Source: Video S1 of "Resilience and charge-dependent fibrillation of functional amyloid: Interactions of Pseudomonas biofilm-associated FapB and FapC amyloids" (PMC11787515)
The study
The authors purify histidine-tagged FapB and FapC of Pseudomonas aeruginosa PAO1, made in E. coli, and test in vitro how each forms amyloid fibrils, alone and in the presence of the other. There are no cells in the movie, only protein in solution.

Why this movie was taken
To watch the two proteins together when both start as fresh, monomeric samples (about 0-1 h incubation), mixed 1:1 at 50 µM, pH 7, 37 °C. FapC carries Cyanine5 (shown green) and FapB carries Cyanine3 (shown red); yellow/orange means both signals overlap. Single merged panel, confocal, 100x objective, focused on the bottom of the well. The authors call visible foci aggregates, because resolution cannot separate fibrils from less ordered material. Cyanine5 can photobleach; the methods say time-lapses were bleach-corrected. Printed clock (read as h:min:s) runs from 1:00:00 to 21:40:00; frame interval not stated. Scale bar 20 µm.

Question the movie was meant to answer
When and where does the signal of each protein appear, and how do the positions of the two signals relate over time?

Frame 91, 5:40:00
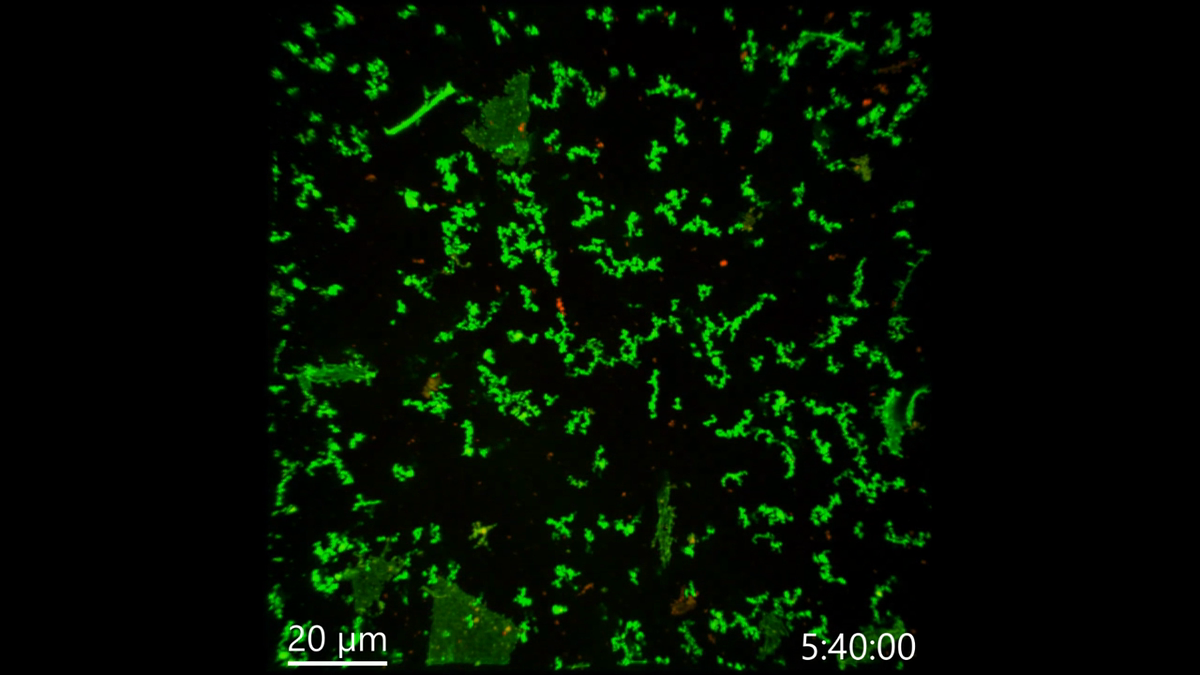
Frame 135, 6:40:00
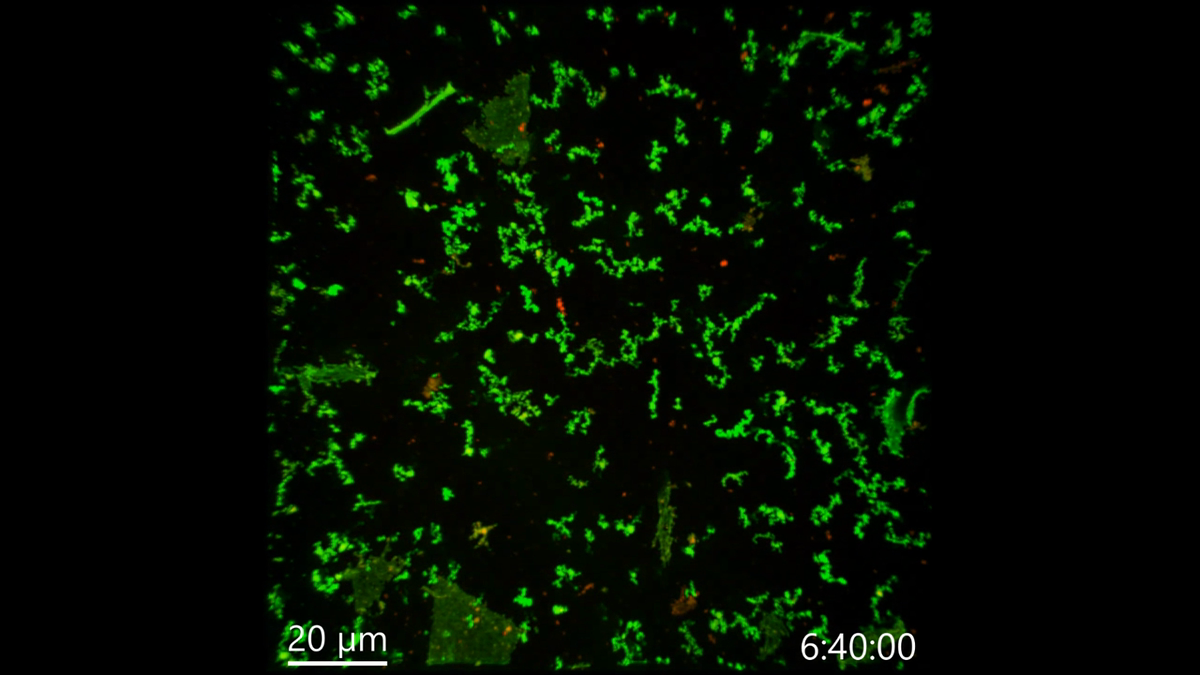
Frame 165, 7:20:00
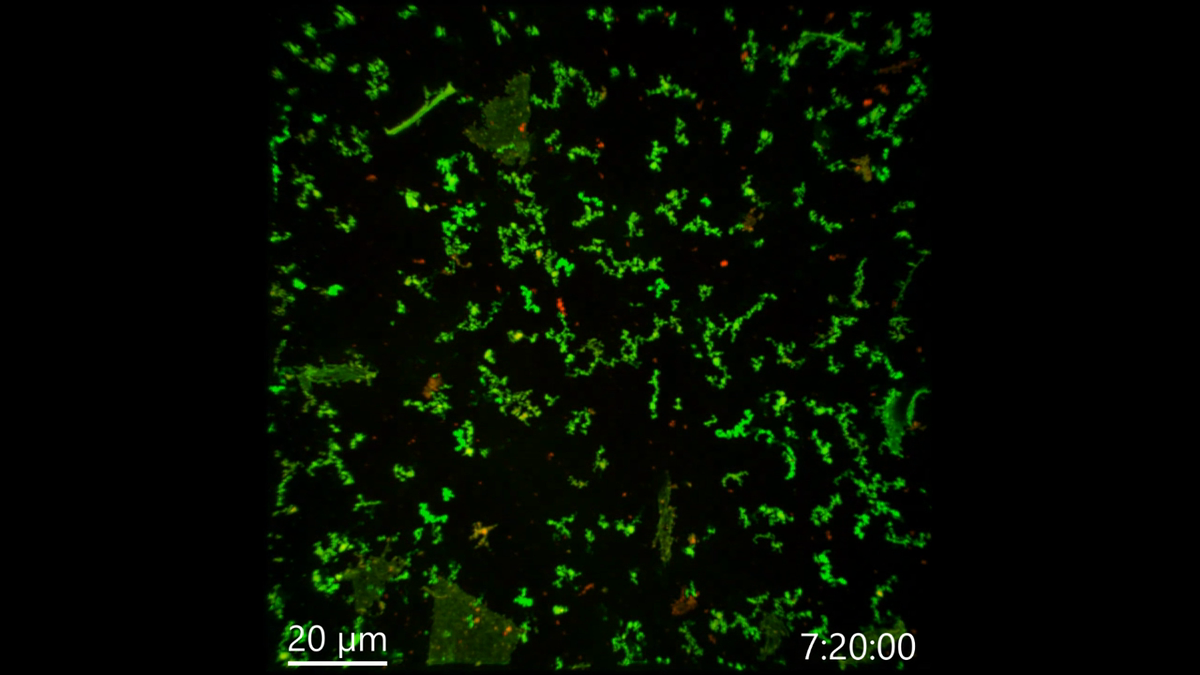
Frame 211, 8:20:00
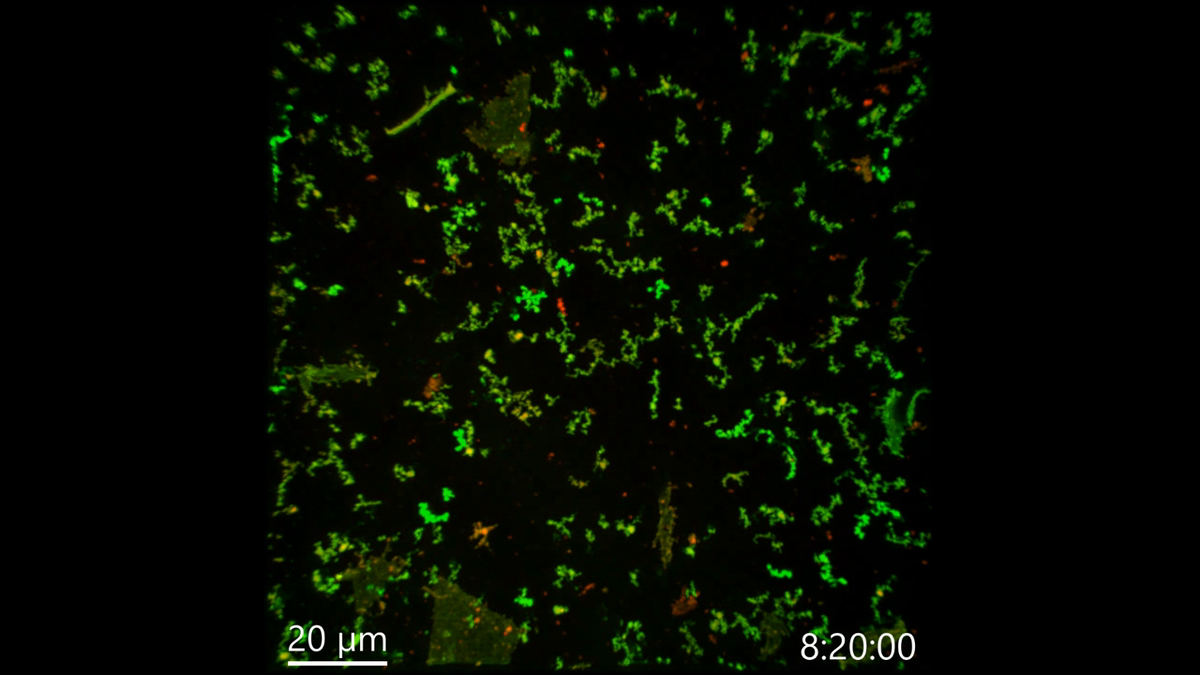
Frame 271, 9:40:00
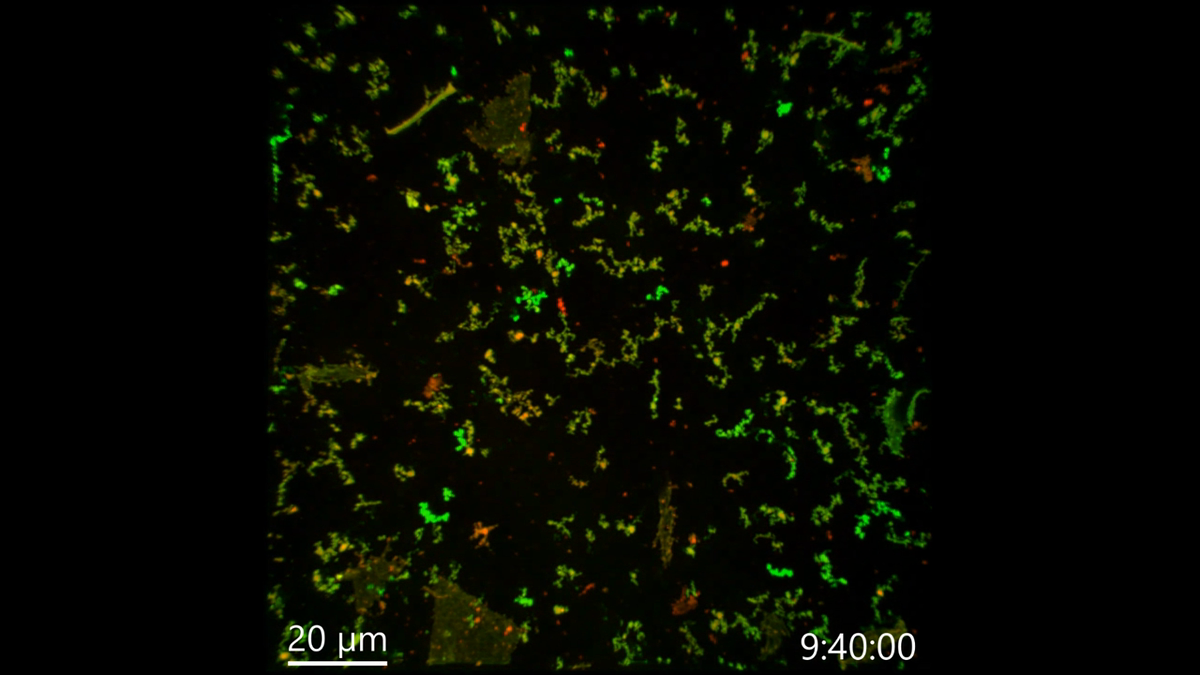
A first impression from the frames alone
Settled FapC exchanges its own signal for FapB signal on a course that starts at landing, not at mixing. Old FapC chains, rods and sheets keep their outlines while FapC signal falls to about a third (earlier notes) and FapB signal rises until it dominates. The clump that lands by 14:40, after more than 13 h with FapB, starts almost free of FapB signal and then follows the same course. Slow coating from solution should already have coated a floating aggregate. Three causes remain open: Cyanine5 bleaching that relieves energy transfer and unmasks FapB already inside; a Cyanine5 photoproduct seen as Cyanine3; or FapB that binds, or even replaces FapC, only on surface-fixed aggregate. If unmasking is right, FapB was within FapC from the start, which reverses a simple reading of 'FapC first, FapB later'.

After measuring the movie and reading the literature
Imaging light probably drives FapC's green-to-red colour switch
In this movie, FapC aggregates on the glass begin to lose their own colour and gain the FapB colour after about the same number of pictures whenever they land, so the switch probably reflects dye damage by imaging light more than FapB arriving late.

The deciding control is missing: nobody shows FapC-Cyanine5 alone in the Cyanine3 channel. What follows rests on one field of one movie, one second movie and one endpoint image.

The first reader saw correctly that settled FapC aggregates keep their shape while their own colour fades and the FapB colour takes over, and that the course restarts at landing. Aggregates present at 1 h stay green until 5 h, then lose most green and gain red about ninefold. The single clump landing at 14:40 arrives without red and begins the same course, ending yellow-green. FapB-only spots do not brighten.

The movie contains an unnoticed test of cause. Its first five images are an hour apart, the rest 20 minutes. I grouped aggregates by landing time. In the left and centre, 14 of 14 groups start to redden after 6.5-8.6 images, although this spans about two to five hours. Early and late landers differ by 0.4 images but by 2.7 hours. A biological clock started at landing would count hours; light dose counts images.

Some results weaken this. On the right side the count spreads to 7.9-12.5, and at one threshold of six hours fit better. At larger red gains the groups diverge. Two clocks, a delay before FapB can bind plus one after landing, tie when objects are scored singly. Late landers are few, and undisplayed early images would undo the fit.

The paper's own control favours light. A sample from the same batch, seen once at 20 h, has green chains with faint, patchy FapB colour, whereas the repeatedly imaged field is red on nearly every chain at 15 h. The authors call the patterns similar, and scaling may differ. Another endpoint experiment shows FapB signal on FapC fibrils at 24 h, so some real association probably exists. The movie's colour change should not be read as its kinetics.

How light makes red is untested. Cy5 is known to become a bluer dye that emits under 561 nm light and mimics colocalisation. Alternatively, bleached Cyanine5 may stop quenching nearby FapB. In the second movie, 13 of 13 objects of separately formed FapC change similarly, so FapB built in from the start is not required. Variable red gain between objects leaves room for hidden FapB.

'Exchange' is therefore not supported; the reader's caution about light was right. Imaging FapC-Cyanine5 alone on this schedule would decide: red means photoproduct; none leaves unmasking or binding.

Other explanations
1. Real FapB binding late, or only on surface-fixed FapC, as main cause (about 0.2). For: two clocks (about 2.4 h after landing, not before about 6.6 h) fit nearly as well; Fig 7A shows Cyanine3 on FapC fibrils at 24 h; Figs S7A/B show some overlap. Against: needs an extra parameter, an onset coinciding with the interval change, and FapC that stays FapB-free while afloat for over 13 h (n=1 clump); S7A chains are mostly green. Some true association alongside the light effect is likely.
2. FapB replaces FapC (below 0.05): outlines persist, and bleaching explains green loss.
3. Red gain or bleach correction: FapB-only spots fall (S1) or stay nearly flat (S2). Against this dismissal: red background rises 1.8 -> 7.7, so a minor part is possible.
4. Undisplayed 20-min images between 1 and 5 h: would spoil the image-count fit (RMS 1.07 h). The interval was not found in the text, so not excluded.
5. Uneven light or focus: red overtakes green at 9.67-10 h left/centre but 14 h far right. It modulates the course but does not explain it.

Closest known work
Nearest, opened: PMC8246296 (passages). Cy5, Alexa 647 and other far-red dyes blue-convert under 642 nm light and emit under 561 nm excitation, giving false colocalisation; an RFP-channel signal rose only where A647-Tensin2 lay. Same dye, similar wavelengths and pattern. Differs: cells, TIRF, no FRET question.
PMC11543600, opened (passages): photoblueing under ordinary confocal imaging, up to about 20% of molecules in ten frames for some dyes. Differs: not Cy5.
PMC2571114, not opened (abstract only): acceptor-photobleaching FRET, the principle behind unmasking.
PMC11787515, opened: source, same movie, read as FapB colocalisation.
Left as new: only that this movie's change of interval ties the onset to image count. My searches found no such report for Fap or other amyloids.

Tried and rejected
One universal red-versus-green curve: failed (gain 0.11-0.29 at 60% green). Strict proportionality of red to green: Spearman 0.42 only, so photoproduct and FRET were not separated. Fixed clock time: RMS 2.7 h. Hours since landing: worse at 11 of 12 threshold-by-region tests, better at 1 (right, normalised 0.2). Two clocks: not rejected. S7A could not be measured by script. Late cohorts are few: 16 objects at 5-8 h, one at 14:40.

